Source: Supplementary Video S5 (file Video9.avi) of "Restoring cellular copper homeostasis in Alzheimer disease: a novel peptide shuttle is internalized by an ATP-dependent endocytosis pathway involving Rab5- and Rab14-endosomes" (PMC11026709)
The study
The authors designed a peptide, AKH-αR5W4, that binds Cu(II) and carries a cell-penetrating sequence, intended to correct copper imbalance in Alzheimer's disease. They use drugs, gene silencing and live imaging in cultured cells to ask how it interacts with and enters cells.

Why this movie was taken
It is one of a set of drug treatments in PC12 cells, a sympathetic neuronal cell model. Living cells were pre-treated for 45 min with 1 µM bafilomycin A1, an inhibitor of the V-ATPase proton pump that acidifies endosomes and lysosomes, then given 10 µM peptide for 5 min. Red is the peptide, labelled with Rhodamine B; nothing else is labelled. Single-panel confocal movie; the printed clock runs from 00:00 to 29:50 over 180 frames, about 10 s apart if read as min:s (the caption says 30 s). Time is counted from peptide addition. No scale bar.

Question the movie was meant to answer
Where does the peptide signal appear over time in PC12 cells treated with bafilomycin A1?

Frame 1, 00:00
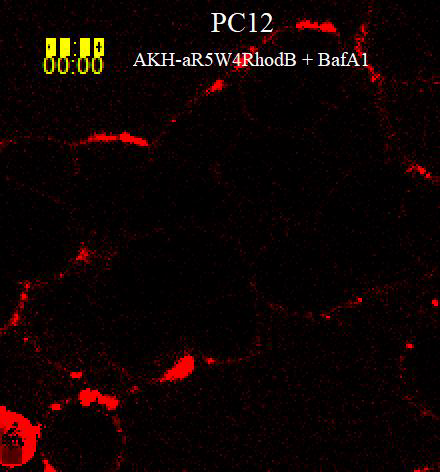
PC12 cells, a sympathetic neuron-like line, lie here in a tightly packed cluster, and the rhodamine-tagged peptide is already binding their surfaces while their interiors stay dark. The peptide's arginine- and tryptophan-rich tail carries positive charge. In other cells such sequences bind anionic surface sugars and phospholipids, then enter by endocytosis, by crossing the membrane directly, or both. Endocytosed cargo normally passes through compartments that the V-ATPase acidifies as they mature toward lysosomes. Bafilomycin A1 blocks that pump, so the experiment asks whether the peptide's entry and later location depend on acidification; the drug does not simply block the first step of uptake.

At time zero, peptide traces the cluster's outer membranes unevenly, with dense patches on free edges and only faint lines where cells touch, probably because it reaches those narrow clefts more slowly. The larger clumps beside the lower cells could be peptide aggregates, membrane-rich debris or locally concentrated binding sites. Most cells show no clear internal puncta or diffuse cytosolic signal. One small, rounded body at the cluster's margin is the exception, filled to saturation; a single view cannot tell a leaky cell from peptide-coated debris, so it should not be read as normal uptake.

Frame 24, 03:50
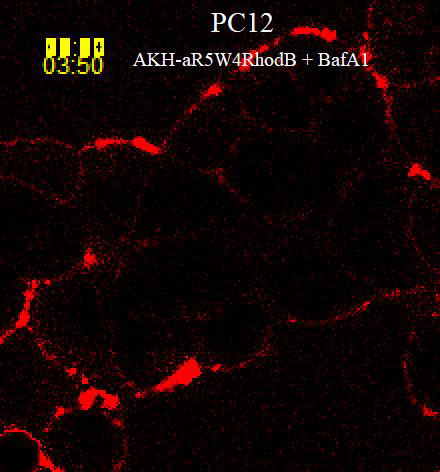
The cells are still accumulating peptide at their surfaces, with no clear entry. Over nearly four minutes, signal becomes more continuous along the cluster's free edges, and faint contacts between cells brighten about one and a half to threefold, probably as peptide diffuses into the clefts and binds there. Much of this gain appears between about 02:30 and 03:10, when some deposits also change shape, so a small focus shift may contribute. The dense deposits stay at cell borders, and interiors remain dark without lasting puncta. Binding itself needs no acidified compartment, so this stage says little yet about bafilomycin's effect on uptake. Some rhodamine B-peptide conjugates switch with pH between a fluorescent form and a closed, non-fluorescent one (PMC8587962), and the linkage here is unknown. Surface peptide shines in the medium, however, so a neutralised lumen should not hide captured peptide altogether, though it could dim it.

The small marginal body empties quickly: by 00:50 it is a labelled rim around an interior with no signal at all, darker than both the medium and the probable nuclei. It may be a dye-excluding droplet or detached body coated with peptide, now cut at another level, rather than a cell taking peptide up.

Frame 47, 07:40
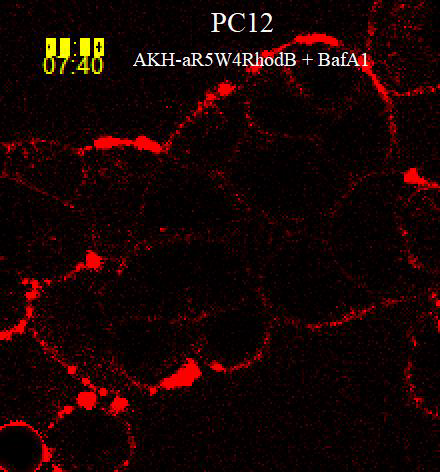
The cells begin to take peptide inside during this interval, while most of it still gathers at the plasma membrane. In the two upper-left cells, discrete spots appear in the cytoplasm beneath the free edge from about 04:30 to 05:10 and stay there through 07:40, each group lying beside a rounded dark area, probably the nucleus. The left-hand cell gains a faint central group over the same minutes, and the upper-right cell becomes finely speckled. Spots that hold their place and brighten fit early endosomes better than membrane cut at a shallow angle, so endocytosis probably starts within about five minutes despite bafilomycin, though no marker confirms this.

Free edges thicken into more continuous labelled bands and more contacts inside the cluster become traceable, fitting continued binding and slow penetration of the clefts. One small spot beside a central contact persists from about 06:20; it could be a docked vesicle or a membrane deposit. Above the lower cells, a bridged deposit resolves into two rounded bodies by about 05:10, yet both stay at the border.

Most deeper interiors remain dark, slightly darker than the medium, so little free peptide has reached the cytosol. Without untreated cells alongside, the amount of uptake cannot be attributed to bafilomycin.

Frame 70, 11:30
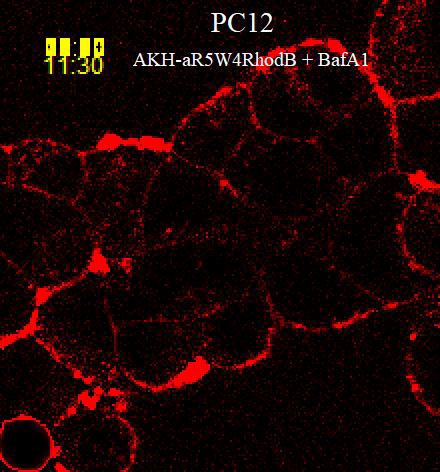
The cells go on taking peptide into internal spots while the membranes inside the cluster gain label. The upper-left cells carry distinct puncta between the free edge and the probable nucleus, the left-hand cell keeps a faint central group, and the upper-right cell's speckle strengthens, all continuing the rise that began in the previous interval. This favours early endocytic vesicles over obliquely cut membrane. The small spot beside the central contact fluctuates in brightness but holds its position throughout, so it is a real, nearly immobile structure, either a docked vesicle or a membrane deposit.

Contacts fill in gradually, probably as peptide diffuses between cells or slides along membranes from dense edge deposits. Part of the gain here is focus: from about 09:40 the section sits at a level where the upper-left neighbour shows spots scattered deep in its cytoplasm, the central junction brightens as it briefly did near 03:00, and the contact between two lower-left cells sharpens into a line by 11:30. The two rounded lower deposits fragment and partly reappear at the same time, making shifting focus likelier than condensation. Most inner cells stay dark, with no obvious diffuse cytosolic entry.

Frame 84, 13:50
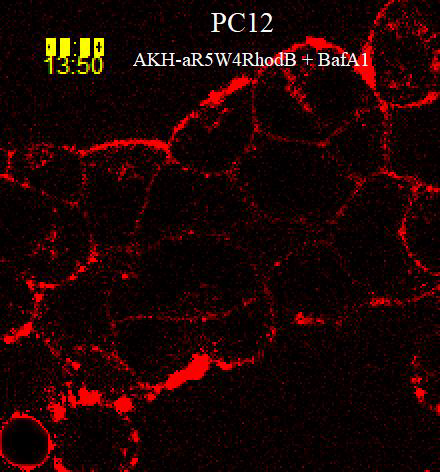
Peripheral cells now hold peptide in coarser, brighter groups of spots, extending the endocytic uptake already under way. The left-hand cell's central group tightens into a clear cluster from about 12:20, its upper neighbour's spots gather beneath the free edge by 13:50, and the upper-right cell's fine speckle sharpens into separate puncta. If these are endosomes, peptide is internalised despite bafilomycin. In HeLa cells and endometrial stem cells the drug did not prevent endocytosis of a receptor but slowed its passage into and out of early endosomes (PMC12563051), so captured peptide might likewise linger in early compartments here. The streak in an upper cell is one arm of a faint V-shaped line traceable since the first minutes, which makes it a cell contact rather than internalised peptide. No diffuse cytosolic signal appears.

The optical section shifts at about 12:10 and drifts again by 13:50: lower deposits rearrange, the deep scatter in the left-hand cell's upper neighbour vanishes, and the lower-left contact fades, so its earlier sharpening was largely focus. Some of the spots' apparent tightening is therefore also a change of level.

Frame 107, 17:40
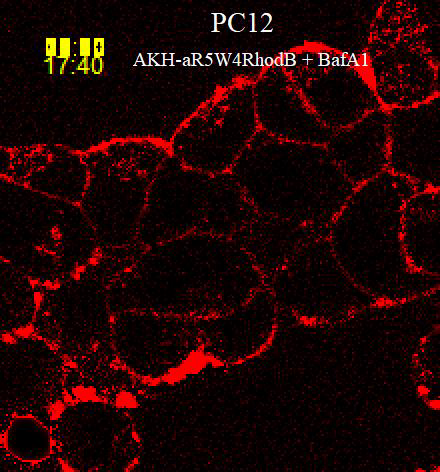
Peripheral cells are moving more peptide into vesicle-like spots, strengthening the case for endocytosis under bafilomycin. The left-hand cell keeps a compact internal cluster that brightens steadily, and the upper-left cells gain puncta that stay between the free edge and a rounded dark area, probably the nucleus. The upper-right cell's speckle becomes denser. Such confined, punctate signal suggests peptide held in endosomes rather than released into cytosol, though without an organelle marker their identity remains a guess.

Cells deeper in the cluster mainly gain membrane label. A large right-hand cell and the lower cells acquire more complete outlines around 15:40, largely together, so a shift in optical section probably contributes; their persistence is also compatible with continued binding. The contact running through the upper cells brightens along its whole curve. Most inner cells show few clear puncta, perhaps because less peptide reaches their surfaces, but the lower inner pair carries a faint patch of spots lying clear of their shared contact, a first hint of uptake there.

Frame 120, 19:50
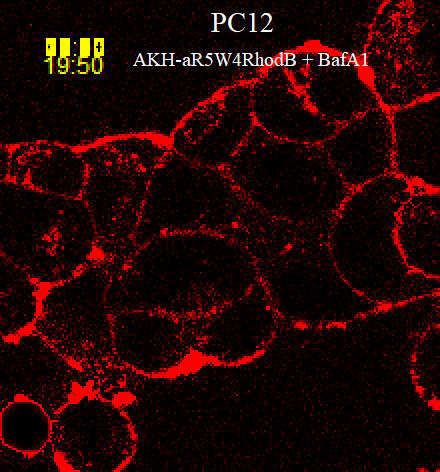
Peripheral cells keep their peptide in discrete spots, consistent with endosomal retention, and uptake now seems to include cells further into the cluster. The left-hand cell's internal group persists throughout, though its spots rearrange. In its upper neighbour, puncta that sat mainly beneath the free edge are also scattered deeper by 19:50. The same deeper scatter was exposed between about 09:50 and 12:00, so a returning optical level explains it better than vesicles moving inward.

A cell near the lower deposits becomes more densely speckled from about 18:00 and stays so. In the lower inner cells, fine speckle forms a patch just above their shared contact, separated from it by a dark gap, which favours early vesicles over obliquely cut membrane, although individual spots fluctuate.

Surface binding probably continues too: beaded patches along the lower-left contacts merge into a more continuous band, mostly after 19:10, although focus may contribute. No diffuse cytosolic signal accompanies these changes, so escape from vesicles is not evident.

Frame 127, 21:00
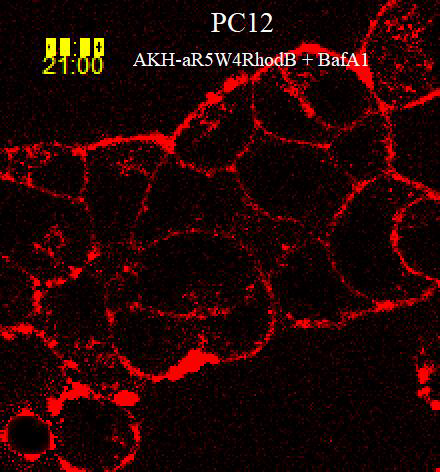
The cells still hold internalised peptide in discrete groups of spots, and this interval tests which of those signals are robust. Between about 20:20 and 20:40 the optical section shifts: several outlines near the lower deposits change together, the small round body's profile narrows, and the contact beside it becomes a curved rim. This is therefore a view of a different level, not rapid shrinkage.

In the left-hand cell the internal group survives the shift as a loose, open cluster, supporting a real vesicle population, probably endosomes. Its upper neighbour now shows puncta mainly beneath the free edge, without the deeper scatter, as expected if that scatter belonged to another level. In the lower inner cells the shared contact is now a thin line with spots lying clear of it, which again favours vesicles over obliquely cut membrane and supports uptake beyond the cluster's edge. Dark cytoplasm between spots still gives no sign of peptide release under bafilomycin.

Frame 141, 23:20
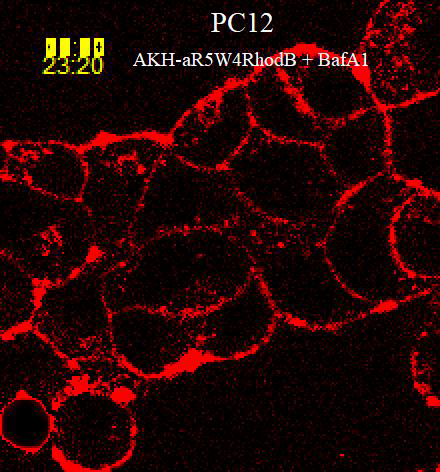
The peripheral cells keep adding peptide to the vesicle-like compartments they already hold, with no clear change in compartment size. The upper-right cell's spots fluctuate from moment to moment but do not become lastingly coarser, so there is no firm sign that endosomes are fusing or swelling. In HeLa cells bafilomycin delayed endosome enlargement rather than causing it (PMC12563051), which would fit spots that gain signal but stay small. The upper cell beside the free edge shows a small looped cluster by 23:20, probably several endosomes gathered together, although several outlines change late in the interval and a shifted section may contribute.

The left-hand cell's internal group persists through that shift, so its earlier loosening was probably not dispersal. In the lower inner cells, a patch of fine spots stays just above the shared contact while others lie along it and below it, so vesicles remain the better reading despite the crowding. Small spots also appear near the central contacts; these could be early vesicles in deeper cells or obliquely cut membrane. Surface label remains strong, and no diffuse cytosolic or nuclear signal emerges, so release from vesicles is still not evident.

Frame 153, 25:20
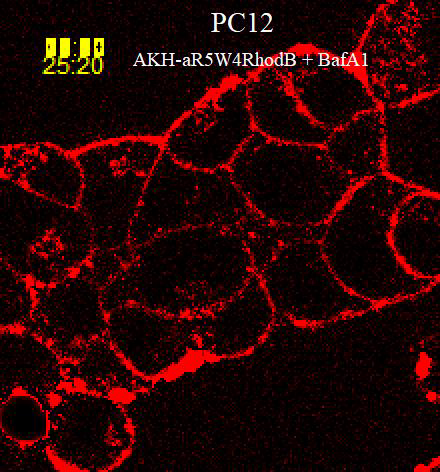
The cells keep internalised peptide in compact groups of compartments, and the rounded lower cell's own spots now come into clearer view. That cell has carried weak, flickering internal spots near one side for many minutes, and they were visible at 23:20; between about 25:00 and 25:30 they brighten into a small cluster just inside its membrane. The left-hand cell's group opens into a looped cluster from about 24:40, while its upper neighbour's spots draw into a tight knot. Endosomes gathering together could do this, but outlines also change together between 24:20 and 24:40, when the small round body narrows and the isolated right-hand cell becomes a dense patch, so a new optical section probably explains much of it.

The upper-right cell stays densely speckled. Plasma-membrane label remains strong and the rounded, probably nuclear, areas stay dark. Peptide thus still looks confined to membranes and vesicles under bafilomycin, with no visible cytosolic release.

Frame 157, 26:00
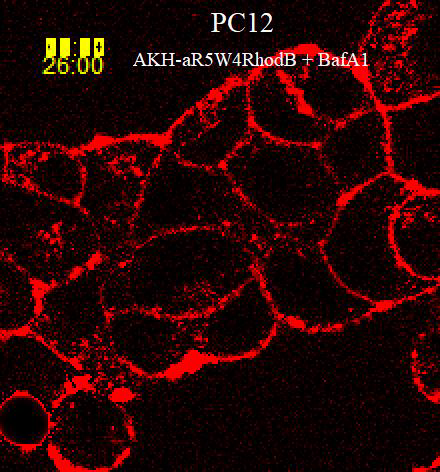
The cells' peptide-filled compartments are being viewed at another level, which helps separate durable vesicle groups from doubtful ones. From about 25:40 to 26:00, the isolated right-hand cell turns from a dense patch into a curved rim around a darker interior, and several contacts shift with it, so a focus change is likelier than remodelling.

The left-hand cell keeps its internal group, now looser, and the knot in its upper neighbour spreads into scattered spots. The rounded lower cell's cluster dims but leaves a few spots in the same place, as expected of a standing group moving partly out of focus. A round cell nested at the right side again shows spots beneath its upper membrane from about 25:50; some were visible there around 24:00 to 24:20 and then faded, so these are probably endosomes that had drifted out of plane.

Near the lower-left deposits, a cell's fine speckle becomes more extensive as its lower outline fades, so obliquely cut membrane remains as plausible as vesicles. Dark cytoplasm and probable nuclei still give no evidence of peptide release under bafilomycin.

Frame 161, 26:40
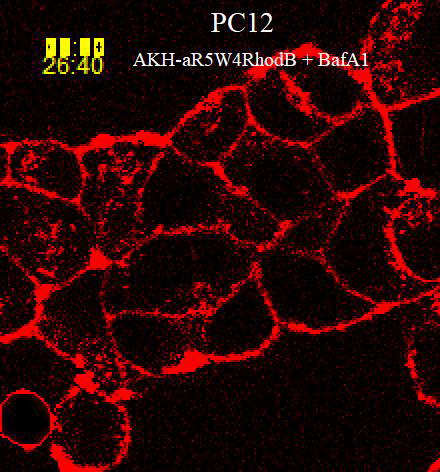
The cells expose more of the contacts in the cluster's centre, showing how deeply peptide has coated their membranes. At 26:20 this region is still mostly faint, broken speckle; by 26:40 it resolves into lines meeting at a bright junction, outlining narrow cell profiles between the larger cells. Such quick, coordinated change across many contacts fits a new optical section better than fresh binding. Some of the small central spots seen earlier may therefore have been obliquely cut membrane, although distinct vesicles at the other level are not excluded.

Vesicle-like signal survives the shift elsewhere. The left-hand cell's group spreads out, its upper neighbour shows scattered spots deep in the cytoplasm and a small loop, as it did at the level seen between about 09:50 and 12:00, and the round right-hand cell's spots beneath its upper membrane become brighter and more numerous, making endosomes there more convincing. In the larger lower inner cell, spots gather just above the shared contact and brighten, favouring vesicles again. Probable nuclei and the cytoplasm between spots stay dark, so peptide still appears confined to membranes and vesicles under bafilomycin.

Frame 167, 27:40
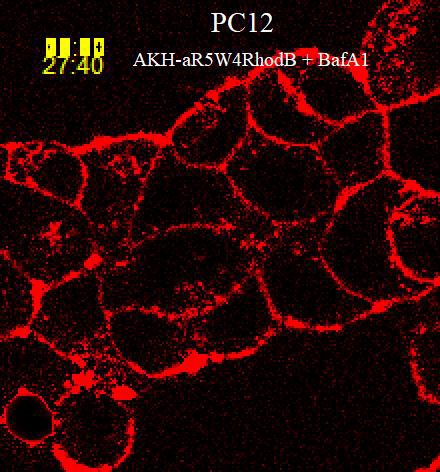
The cells keep their captured peptide in the same few vesicle groups while the optical section drifts again. From 26:40 to about 27:20 little changes. By 27:30 to 27:40 the central contacts that had just resolved into lines break back into speckle, and a dense patch beside the oval central cell thins as its opposite contact thickens. Membranes brightening and fading together in opposite places fit a new section better than peptide leaving or binding, so binding probably varies with height along each contact.

The left-hand cell's spread group is compact again, and its upper neighbour's scattered spots reduce to a small knot, much as at 25:20. Their return suggests long-lived, probably endosomal, clusters sampled at different levels rather than vesicles repeatedly gathering and dispersing. Spots above the lower inner cells' shared contact persist through the shift, strengthening the case for vesicles there. Probable nuclei and cytoplasm remain dark, so there is still no visible release under bafilomycin.

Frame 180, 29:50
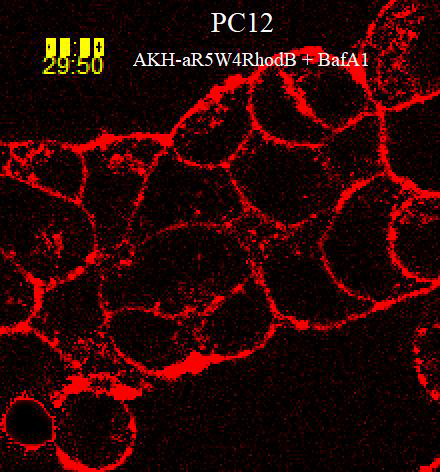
The cells end the half hour with peptide mainly on their plasma membranes and a smaller share in vesicle-like groups, so bafilomycin has not prevented all apparent uptake. These groups are still gaining signal late in the movie: the sampled ones are about nine to twenty times brighter, as displayed, than at the start. The left-hand cell keeps its internal group, looser by 29:50, its upper neighbour again holds a compact knot beneath the free edge, and the upper-right cell stays densely speckled.

Deeper candidates survive too. Spots beneath the round right-hand cell's upper membrane dim near 27:50 but are bright again by 29:50, and those above the lower inner cells' contact fluctuate without vanishing, which strengthens the case for vesicles inside the cluster. The lower deposits bridge, separate around 28:40 and bridge again as the focus moves. Over the whole movie, sampled free edges reached half their final brightness within about 5 to 10 minutes and most contacts only near 17 to 20 minutes, as expected if peptide penetrates the clefts slowly.

Probable nuclei brighten slightly but only to about the level of the medium, which haze from brighter membranes could explain, so release is not evident. Whether bafilomycin reduced uptake or trapped peptide in vesicles needs untreated cells and organelle markers.

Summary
PC12 cells bind the rhodamine-tagged peptide at their plasma membranes and, within about five minutes, begin to internalise a smaller share into vesicle-like compartments. Its positively charged sequence probably attaches to anionic surface sugars and lipids, as similar peptides do in other cells. At 00:00 the cells carry patchy label on free edges and dark interiors. Sampled free edges reach half their final brightness by about 5 to 10 minutes, but most contacts only near 17 to 20 minutes, probably as peptide slowly reaches the clefts. Discrete internal spots appear in the upper-left cells from about 04:30 to 05:10, with a faint group in the left-hand cell and speckle in the upper-right cell by 07:40. They sharpen by 13:50, persist through repeated focus shifts and brighten about nine- to twentyfold, as displayed, by 29:50. Drifting focus changes their shape, so I cannot infer fusion or transport. Probable nuclei stay dark, ending about level with the medium, consistent with retention in endosomes, which no marker confirms.

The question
The movie answers the question partly. In bafilomycin-treated PC12 cells, peptide appears first on free plasma membranes (00:00), then as intracellular spots in several peripheral cells (from about 05:00, clear by 13:50), while cell contacts, faint from the start, fill in more slowly throughout. A few inner cells hold spots by the last ten minutes. Plasma membrane remains the dominant site, and no obvious diffuse cytosolic or nuclear signal appears, although dilute peptide could be missed. The location is therefore fairly clear, but compartment identity is not. Nor does the movie show whether bafilomycin slows uptake, blocks maturation or traps peptide, because it contains no untreated cells, organelle marker or check of V-ATPase inhibition. Three companion PC12 movies whose labels name no drug already show internal spots at 00:00 and brighten only about 5 to 11% over 20 minutes, against about 2.6-fold here. Rab expression, more saturated deposits and possibly different display settings prevent treating that as bafilomycin's effect.

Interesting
First, cells differ in apparent uptake: the upper-right cell is densely speckled, left-hand cells hold compact groups, and many inner cells show few spots. Peptide access or endocytic activity could explain this. I am moderately confident in the difference; z-stacks with a fluid-phase tracer, in sparse and packed cultures, would test it.

Second, thick deposits persist on some free edges from 00:00, suggesting peptide clustering on anionic sugars or trapped aggregates. Persistence is clear, the cause is a guess, and saturation hides their growth. Heparinase treatment, a scrambled peptide and photobleaching recovery could separate these.

Third, the small round marginal body changes from filled to a labelled rim within about 50 s, and its interior then has no signal at all, darker than the medium and the probable nuclei. It may be a dye-excluding droplet or detached body with a peptide-coated surface rather than a cell; a detector effect at the first, saturated frames is also possible. Confidence is low because focus shifts; transmitted light, nuclear and viability stains in z-stacks would identify it.

